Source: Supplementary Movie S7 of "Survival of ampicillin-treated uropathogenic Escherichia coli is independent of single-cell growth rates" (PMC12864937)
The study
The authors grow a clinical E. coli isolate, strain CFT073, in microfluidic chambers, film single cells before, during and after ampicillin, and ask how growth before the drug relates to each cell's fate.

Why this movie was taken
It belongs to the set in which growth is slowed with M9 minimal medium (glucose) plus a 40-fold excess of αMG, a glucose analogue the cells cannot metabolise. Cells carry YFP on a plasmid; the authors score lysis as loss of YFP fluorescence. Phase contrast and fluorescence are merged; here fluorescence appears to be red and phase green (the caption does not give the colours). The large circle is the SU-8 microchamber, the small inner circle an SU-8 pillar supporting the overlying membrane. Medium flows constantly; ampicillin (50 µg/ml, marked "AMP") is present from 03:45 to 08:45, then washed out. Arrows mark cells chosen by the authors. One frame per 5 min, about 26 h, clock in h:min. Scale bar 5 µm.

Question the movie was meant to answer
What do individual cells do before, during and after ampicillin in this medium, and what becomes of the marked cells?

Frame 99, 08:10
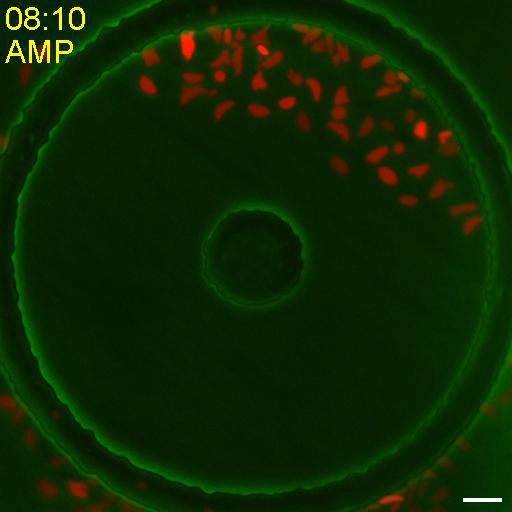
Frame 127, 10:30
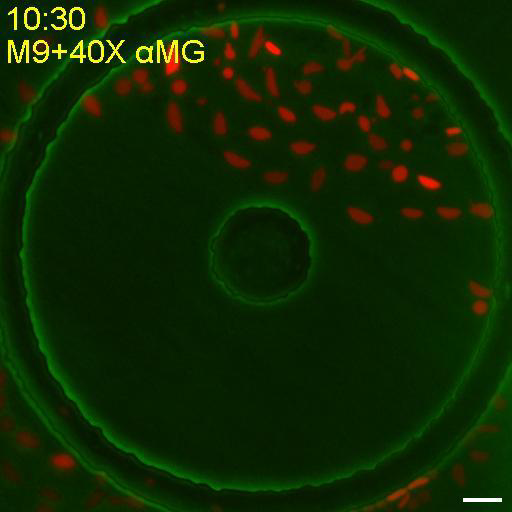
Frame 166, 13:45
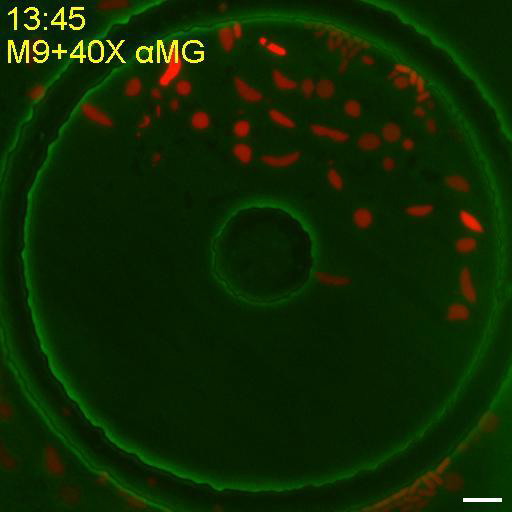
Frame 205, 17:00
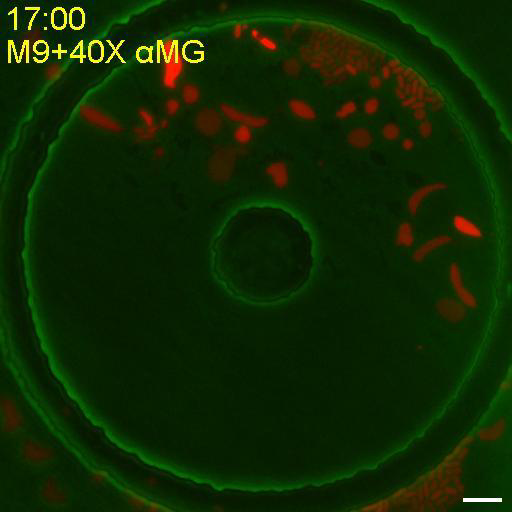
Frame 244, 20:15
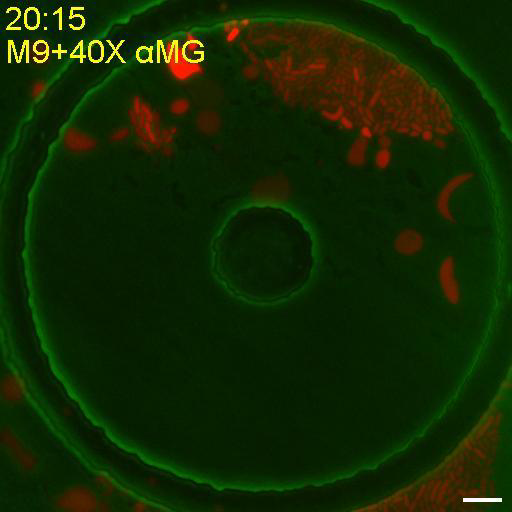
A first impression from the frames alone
A fragment of a deformed cell draws into a thin thread, divides and founds a bundle of regular rods. Seen: a small irregular YFP piece separates from a lobed body by 10:40, becomes a thread of about 3 µm by 12:05, and splits near 12:30. It passes through irregular, curved small cells (13:20–15:35) before becoming a bundle of parallel rods. Inference: a damaged cell, probably a daughter of the isolated marked cell, rebuilt width control from a fragment. L-form reversion is known, but here it would be a post-antibiotic survival route distinct from rods that never lost shape. Lineage is uncertain because the label hides the parent.

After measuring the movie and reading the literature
Broken piece of drug-damaged bacterium regrows as rods
After ampicillin is washed out, one small piece breaks off a misshapen E. coli cell, grows and divides into rods while the rest of that cell disappears; the authors already describe such events, and another group reported them earlier.

What cannot be tested here comes first: the movie has no wall, DNA or MreB marker, so whether the parent lost its wall, or the fragment rebuilt its control of width, stays open. What can be tested is whether a scrap of a drug-deformed E. coli founds rods. For the one fragment tracked from its parent (1 of 1), it does.

The isolated cell marked by the authors divides before the drug. Its upper daughter is followed without obstruction to frame 106. The on-screen label then covers part of it, but its fluorescence stays visible between the letters until it emerges lobed at frames 120-124. One lobe separates at frames 126-131. Total fluorescence is nearly conserved (22,901, then 25,514), leaving little room for a hidden rod; the fragment takes about 23%.

The fragment lengthens from 2.7 to 4.8 µm at an apparent width of 0.78-0.92 µm, close to the single measurable pre-drug rod (0.86 µm), and its fluorescence doubles in about 92 min. It is thus not a stretched thread, and no recovery of width is shown. It divides at 12:30-12:40. The parent's remnant is gone by 12:55, consistent with lysis. Descendants are curved, then form a bundle of rods.

Against generality, six other small pieces of unverified origin grow slowly or not at all over the stretches tracked. The large right-hand colony may itself start from an arm of a lobed body, so this movie gives no clean contrast with undamaged founders.

The sequence repeats in 1 of 5 other movies. In S6, plain M9, an amoeboid body sheds pieces and loses its signal between frames 145 and 146; the two groups of pieces then gain fluorescence, 138k to 372k and 183k to 253k by frame 170. One group was flat before that. Founders in S8 and S9 look like rods; in S10 and S11 nothing regrows inside the chamber. αMG is therefore not required, though at 80 g/l it might protect fragile cells. Confinement may help too.

None of this is new. The source paper reports cells that regrew after fragmenting from an amoeboid L-form shape, first irregular and then normal, and repeats it in the Discussion; Figs 3 and 4 and the supplement text show no fragment analysis. The nearest other paper, PMC12074638, reports rod populations from left-behind pieces of ampicillin-treated E. coli in LB and M9. PMC7991099 and PMC6463199 show L-forms and giant protoplasts returning to rods. What is left is one lineage's numbers and a scoring point: a cell can lyse and still leave progeny.

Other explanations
1. An intact rod hidden under the label or behind the parent: about 0.05. Against: parent tracked unlabelled to frame 106, signal visible through the label, fluorescence nearly conserved, piece first seen as a lobe of the parent. For: resolution is limited, the label covers part of frames 107-119, and the fragment has normal rod width.
2. A cell carried in by flow: about 0.01. Against: it appears in contact with the parent in consecutive 5-min frames.
3. Passive stretching of a membrane tube, rods from elsewhere: about 0.02. Against: fluorescence doubles in 92 min and the lower half is followed into the bundle.
4. Compression artefact: below 0.01. Block edges are visible, but the structure persists for hours and is also seen in phase.
5. The shallow chamber shapes the cell: a possible contributor, untested. The authors concede it; PMC7991099 saw return to rods under a 0.7 µm ceiling but not 1.1 µm with PenG or Fos.
6. αMG as osmoprotectant: 80 g/l, about 0.41 M by my arithmetic; a possible contributor, untested, but not required since S6 in plain M9 shows the same.

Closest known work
Nearest: PMC12074638 (eLife 2025, opened): ampicillin-treated E. coli in LB and M9; L-form-like cells crawl and leave parts behind, and 'rod-shaped regrowing cell populations emerged even from the small and left-behind cell bodies'. Same drug and event; differs in strains (MG1655, MF1) and in having no αMG.
PMC12864937 (source, opened): describes the event in general terms; no single-lineage measurements found.
PMC7991099 (opened): E. coli L-forms return to rods after cefsulodin, PenG or fosfomycin removal in a 0.7 µm gap; deliberate induction in special medium, anaerobic.
PMC6463199 (opened): giant E. coli protoplasts return to rods by various pathways; prepared protoplasts.
PMC9603335 and PMC12880740 (abstracts only): E. coli L-forms proliferating in meropenem; spheroplasts of clinical Enterobacterales returning to rods.
Left as new: only the numbers for this one lineage.

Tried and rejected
Hidden-rod origin: tested by tracking through the label and by the fluorescence budget; unlikely. Drift, splice, repeats: none in the relevant frames. Passive stretching: rejected by growth. Width recovery: not claimed, as the width is flat, near resolution, with one comparison rod; the width measurement failed on the marked cell under the arrow and label. Clean contrast with an unharmed-rod founder in this movie: not established. Requirement for αMG: rejected by S6. Results against a simple story: a mean over a fixed window in S6 fell from 55 to 43 before lysis, because that window also held part of the body, and one S6 group was flat before lysis (188k to 183k); growth there is shown only afterwards. Small-piece tracking in this movie gave mostly slow or no growth.

